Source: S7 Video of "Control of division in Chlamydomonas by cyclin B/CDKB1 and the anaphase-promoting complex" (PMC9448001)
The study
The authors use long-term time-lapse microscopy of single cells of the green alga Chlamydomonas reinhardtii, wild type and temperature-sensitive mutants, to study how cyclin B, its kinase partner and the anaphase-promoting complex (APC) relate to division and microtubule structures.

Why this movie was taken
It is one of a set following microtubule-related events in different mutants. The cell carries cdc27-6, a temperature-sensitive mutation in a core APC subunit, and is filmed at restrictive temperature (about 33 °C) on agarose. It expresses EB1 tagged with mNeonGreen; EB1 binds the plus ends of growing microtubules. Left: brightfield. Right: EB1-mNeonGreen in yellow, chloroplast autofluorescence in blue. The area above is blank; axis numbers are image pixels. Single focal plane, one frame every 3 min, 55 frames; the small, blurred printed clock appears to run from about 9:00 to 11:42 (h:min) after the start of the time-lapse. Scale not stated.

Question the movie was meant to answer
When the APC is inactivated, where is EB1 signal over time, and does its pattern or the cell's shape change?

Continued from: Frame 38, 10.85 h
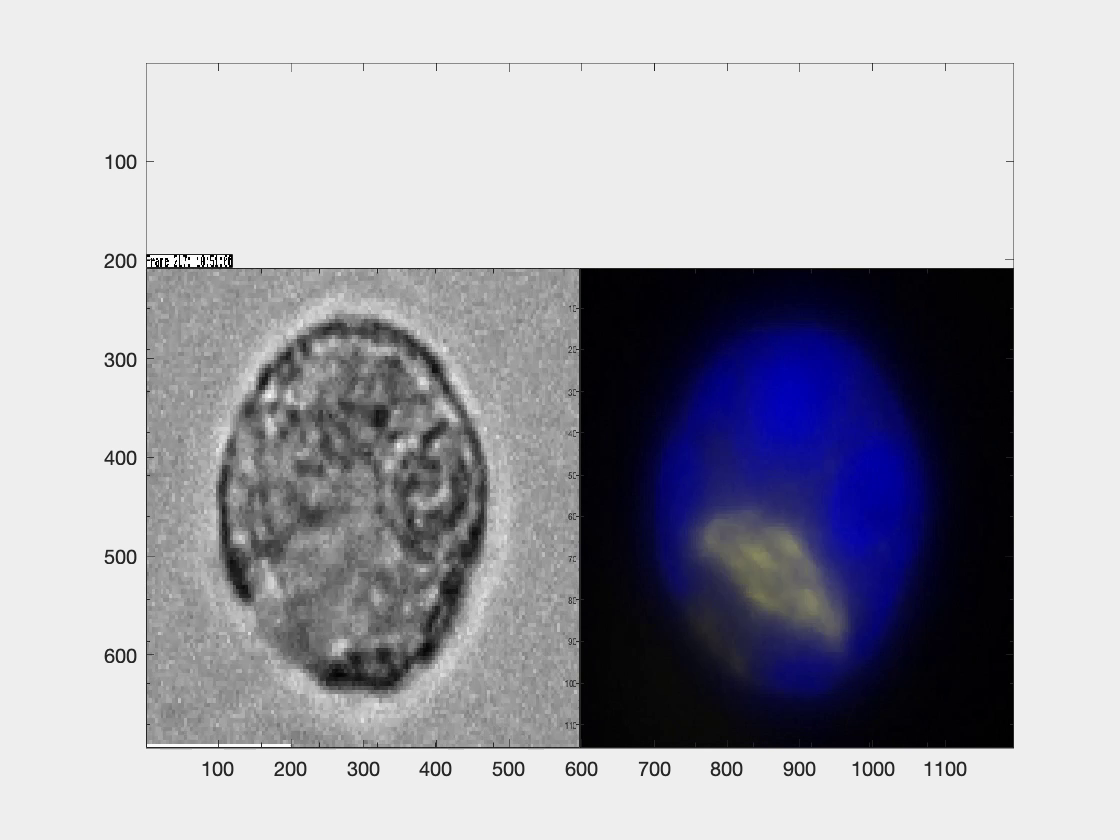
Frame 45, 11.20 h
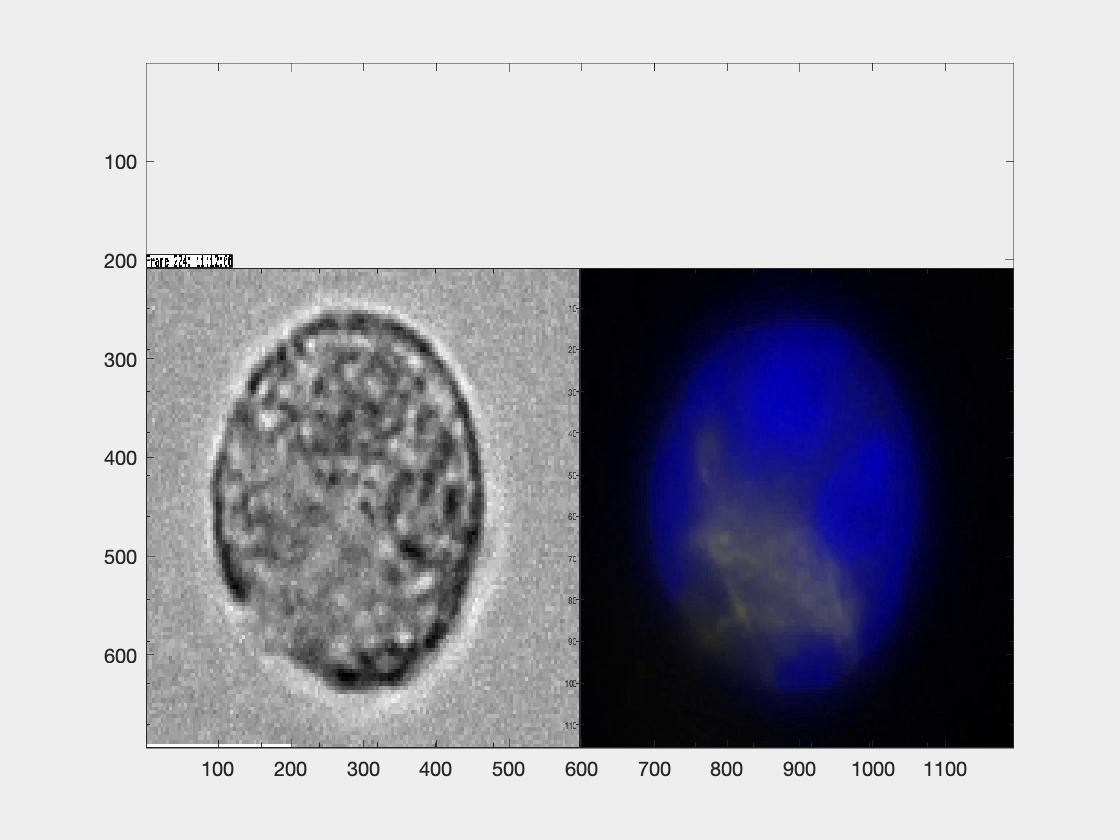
The cell is losing its compact spindle after about 80 min of arrest, without dividing. The EB1 body is still tapered at 10.95 h and begins to fray at one end by 11.00 h, but stays about as bright until 11.05 h; it then dims and by 11.10-11.15 h loosens into streaks. By 11.20 h a broad, fainter haze remains, crossed by thin EB1 lines along the chloroplast margins and toward the anterior cortex. A separate streak, faint at first and clearer from 11.15 h, runs posteriorly along one flank. Total EB1 in the plane hardly changes from 10.95 to 11.20 h while the peak falls by about a quarter, so EB1 is mostly spreading out rather than being lost.

Spindle microtubules are probably losing their bundling while others grow out into the cytoplasm. The cell may be slipping from mitosis, or its spindle may be disorganising while the cell stays mitotic. Other work favours the second: arrested cdc27-6 cells keep a nuclear replication protein dispersed, as wild-type cells do only briefly in mitosis, for many hours (PMC8081180). Focus drift could explain some dimming, but not easily the new, distinct streaks. No separated halves, clear furrow or single anterior EB1 focus appears, and the anterior margin is at most flattened or shallowly concave, so neither anaphase nor a return to the interphase array is shown.

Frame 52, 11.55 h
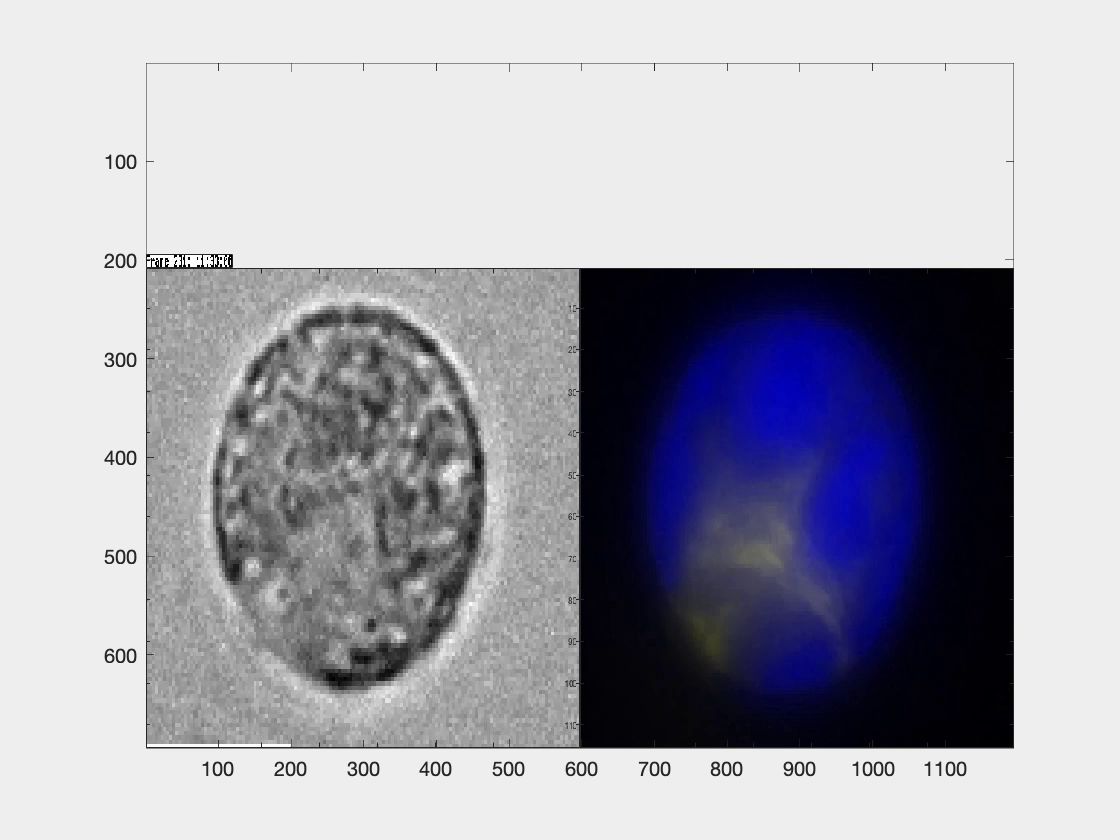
The cell does not simply lose its microtubules after the spindle loosens; it rebuilds them into an extended array, still without dividing. By 11.25-11.30 h the EB1 haze resolves into a band across the deep side of the former spindle region and an arm along the chloroplast margin. The band becomes patchy and brighter at 11.40-11.45 h, then re-forms, and by 11.55 h band and arm arch over a rounded area. The EB1-poorest part of that area coincides with the anterior chloroplast lobe, so it is probably space the organelle excludes from the array rather than a nucleus. The posterior streak fades, so that branch was transient.

EB1 also gathers, weakly, at the anterior cortex near the former basal-body focus, so nucleation there may be recovering. This argues against outright microtubule loss but does not show slippage out of mitosis: the deep band has no counterpart in the earlier interphase array, and it could be a cleavage-type array forming without a furrow, or a disorganised spindle remnant in a cell that is still mitotic.

The flattened anterior margin rounds out rather than ingressing, so cytokinesis has not begun.

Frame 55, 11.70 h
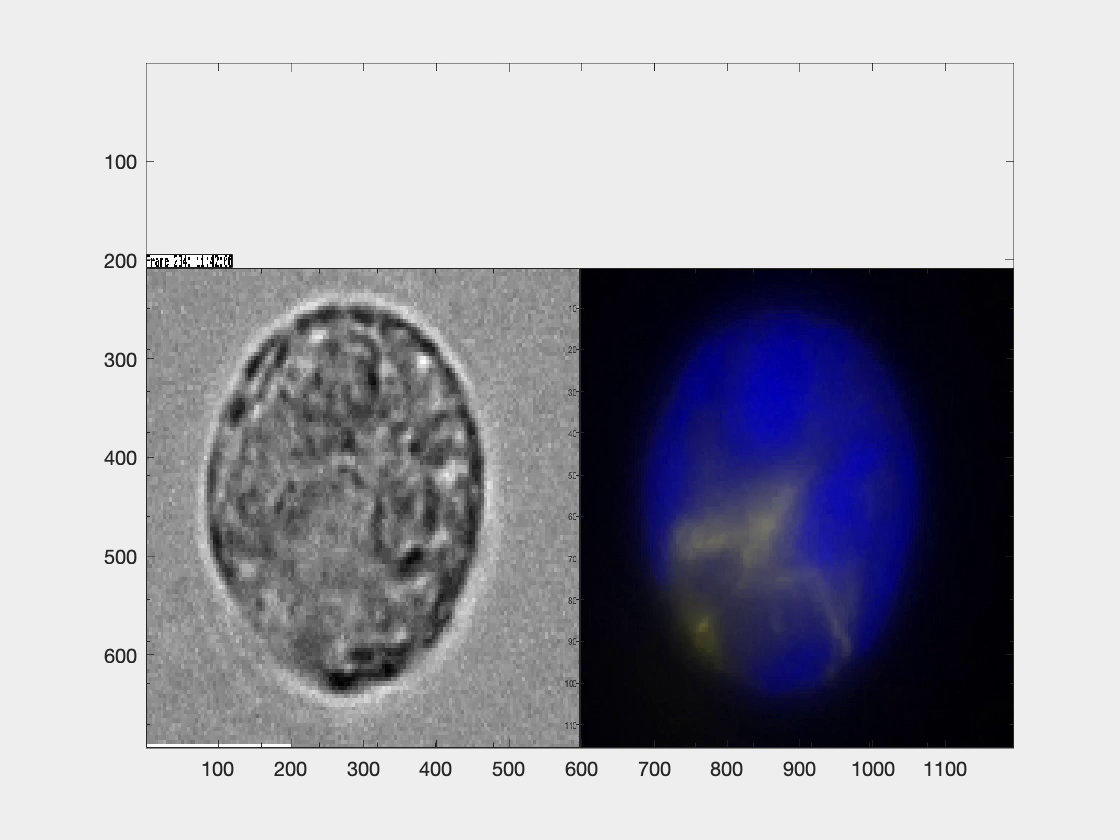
The cell ends the movie still undivided, nearly 2 h after its spindle appeared, but its microtubules are far from static. The deep EB1 band becomes a sharp, almost straight line reaching one flank at 11.60 h. It then brightens and tilts toward the cleft between chloroplast lobes by 11.65 h, and by 11.70 h is broader and bent, with a thin EB1 line linking it to the arm along the chloroplast margin. Growing plus ends are probably remodelling bundles that follow the space between organelles. Because the band changes angle within minutes and no furrow forms, a stable cleavage array now looks less likely.

At the anterior cortex, EB1 dims at 11.60 h and is again a compact focus by 11.70 h, consistent with a surviving nucleation site near the basal bodies, though focus could contribute. The cell has thus lost its compact spindle without visible anaphase or cytokinesis. Whether it slipped out of mitosis or stayed mitotic with a disorganised array would need cyclin B and nuclear markers.

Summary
In Chlamydomonas, the basal bodies organise interphase microtubules from the anterior end. At division, a spindle separates the chromosomes, and the APC permits anaphase and mitotic exit by triggering destruction of securin and cyclin B. This cdc27-6 cell starts with EB1 at one anterior cortical site, which tightens from about 9.20 h. At 9.70 h the focus becomes two, and by 9.75 h growing microtubules form a spindle-like body. The cell keeps that body undivided until about 11.05 h, while it narrows, loosens, recovers and turns by roughly 25 degrees, so plus ends probably keep growing and the spindle is maintained rather than frozen. It frays from 11.00 h and has spread into streaks by 11.20 h, with little loss of total EB1. From 11.25 h the cell builds shifting EB1 bands along the chloroplast margins, and a compact anterior focus is present again at 11.70 h. Spindle assembly thus proceeds, but anaphase and cytokinesis are never visible. EB1 alone cannot settle whether the late array reflects slippage or a disorganised mitotic state; in other work arrested cdc27-6 cells kept a mitosis-like dispersal of a nuclear protein for many hours (PMC8081180), which favours the second.

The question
The movie answers this largely for EB1. EB1 location is clear in the imaged plane: an anterior focus until 9.65 h, one undivided spindle from 9.75 to about 11.05 h (10.30 and 10.85 h show it well), then streaks and bands plus an anterior focus by 11.70 h. The hold lasts 75-80 min; in the study's wild-type movie at the same interval, the spindle-like body appears in one frame and a furrow is open 3 min later, whereas cdc20-1 cells, mutated in an APC activator, also hold undivided EB1 bodies for more than an hour. Cell shape changes little: the cell stays an oval, with shallow, reversible dents around 10.40-10.50 h, no lasting furrow and modest enlargement. The dent beside the pyrenoid lies where the wild-type cell forms its second cleft, so it may be an unsustained attempt at cleavage. This fits failed anaphase after APC loss. However, one cell without a chromosome marker or cyclin B readout cannot establish the final cell-cycle state.

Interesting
1. The cell dismantles its spindle without visible anaphase, then regains an anterior EB1 focus near the original site (11.00-11.70 h). A cdc20-1 cell in the study also ends a long hold with spreading EB1 bands and then a compact focus at the anterior side, so this may be a late behaviour of APC-blocked cells. The sequence is fairly certain; whether it is mitotic exit is not known. Imaging EB1 with tagged cyclin B, a nuclear-envelope marker and a basal-body marker in z-stacks would test it.

2. The cell outline is about 10% longer and 11% wider at 11.70 h than at 9.00 h, and more than half of the gain comes before 10.85 h, including a small, partly reversed swelling as the spindle forms. Growth or water uptake may continue during arrest. I am fairly sure of the larger outline, less of a volume increase, since flattening could mimic it. Volume imaging with and without light or osmotic support would help.

3. The pyrenoid's smooth ring at 9.00 and 9.65 h becomes angular from about 9.80 h and is hard to recognise at 11.70 h. It may partly disperse, as the pyrenoid condensate does during normal division (PMC13086578). Confidence is low because focus varies. Tagged Rubisco in z-stacks would distinguish dispersal from displacement.

